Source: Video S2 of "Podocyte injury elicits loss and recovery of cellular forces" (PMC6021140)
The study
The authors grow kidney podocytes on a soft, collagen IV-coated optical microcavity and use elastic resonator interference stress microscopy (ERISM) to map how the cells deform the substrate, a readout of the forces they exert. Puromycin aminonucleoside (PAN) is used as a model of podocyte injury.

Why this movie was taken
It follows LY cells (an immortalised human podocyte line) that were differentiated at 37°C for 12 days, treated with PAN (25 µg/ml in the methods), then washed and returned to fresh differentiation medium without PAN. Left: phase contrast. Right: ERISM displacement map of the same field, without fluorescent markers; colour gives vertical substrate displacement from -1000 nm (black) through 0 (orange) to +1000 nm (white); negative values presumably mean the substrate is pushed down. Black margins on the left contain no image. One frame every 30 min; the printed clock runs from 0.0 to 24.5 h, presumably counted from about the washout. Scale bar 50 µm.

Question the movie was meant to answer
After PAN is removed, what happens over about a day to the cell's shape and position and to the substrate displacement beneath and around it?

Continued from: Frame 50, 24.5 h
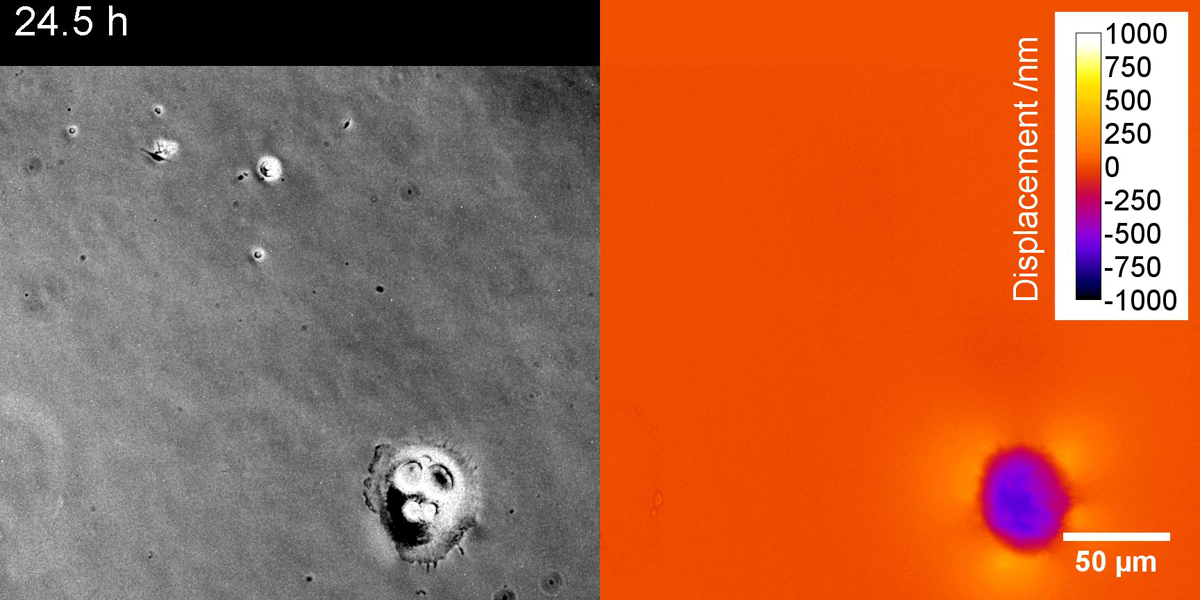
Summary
A podocyte grips collagen IV through integrin adhesions and pulls on them with actomyosin. On this soft substrate, such contraction lifts the margin and indents the region beneath the cell. After PAN washout, this podocyte was spread but mechanically almost silent (0.0 h). Until about 8 h it mainly crawled, extending lamellae and stretching retraction fibres until some broke and left fragments. The substrate barely moved, apart from a dip of 10–35 nm that travelled with the body. A separate broad depression stayed put and shallowed from about 30 to 10 nm over the day, probably an old contraction imprint relaxing.

Uplift at the margin appeared first, from 8.0 h, while the cell was still spread. The tail was shed by 8.5 h and the cell compacted by 9.5 h. By 10.0 h it indented the substrate by roughly 330 nm, with uplift at its margin, probably through myosin II and reinforced adhesions. It then kept crawling, carrying the indentation with it. Contraction strengthened and eased irregularly, with depth peaks near 13.0, 14.5, 17.5, 20.0, 21.5 and 22.5 h, two of them about 950 nm, while the cell changed direction repeatedly. It ended compact and nearly stationary, still indenting the substrate by about 570–630 nm.

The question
After washout, the podocyte changes from a spread cell roughly 100 µm long to a compact one of about 60–80 µm, and relocates roughly 220 µm net, with reversals. Substrate displacement begins near zero (0.0, 6.0 h), rises at 9–10 h, and remains large but fluctuating (13.5, 20.5, 24.5 h). The indentation lies beneath the cell and follows it, while uplift surrounds its margin.

The movie answers this clearly for one cell. It runs roughly opposite to the companion PAN-addition movie, apparently of the same field, in which a compact podocyte with indentations of about 900 nm or more becomes spread and nearly silent at 6–8 h. Compaction with force therefore looks like return toward the starting state. Recovery is only partly shown: depth is affected by footprint size, indented volume fluctuates and ends near 700 µm³ against about 860 µm³ at the start of PAN addition, and there is no mock-washed control.

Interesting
1. Force rises abruptly after hours of crawling, starting as marginal uplift and deepening most after the cell has shortened. This could mean that protrusion recovers before, or escapes, PAN injury while strong contraction needs adhesion or myosin rebuilding. Timing is clear, mechanism uncertain. Test with live paxillin and myosin reporters, ROCK or myosin II inhibition, and mock-washed controls.

2. The severed tail dents the substrate by about 140 nm between two small uplifts at 11.0 h, then rounds up, and the signal is gone by 12.0 h. Local actomyosin and adhesions may work without the cell body. I am moderately confident, from one fragment. Test by laser-cutting processes, with and without blebbistatin, and staining fragments for actin, vinculin and nuclei.

3. Vacuole-like bodies appear from 12.5 h, become fewer and larger, and persist at 24.5 h alongside strong contraction. Large rounded bodies also appear briefly in the PAN-addition movie at 1.5–2.5 h, during strong contraction, so they may accompany contraction or stress rather than mark incomplete recovery. They may be swollen endosomes or macropinosomes. Their persistence is clear, their identity unknown. Test with dextran uptake, Rab5, Rab7 and LAMP1 markers, and comparison with untreated cells.

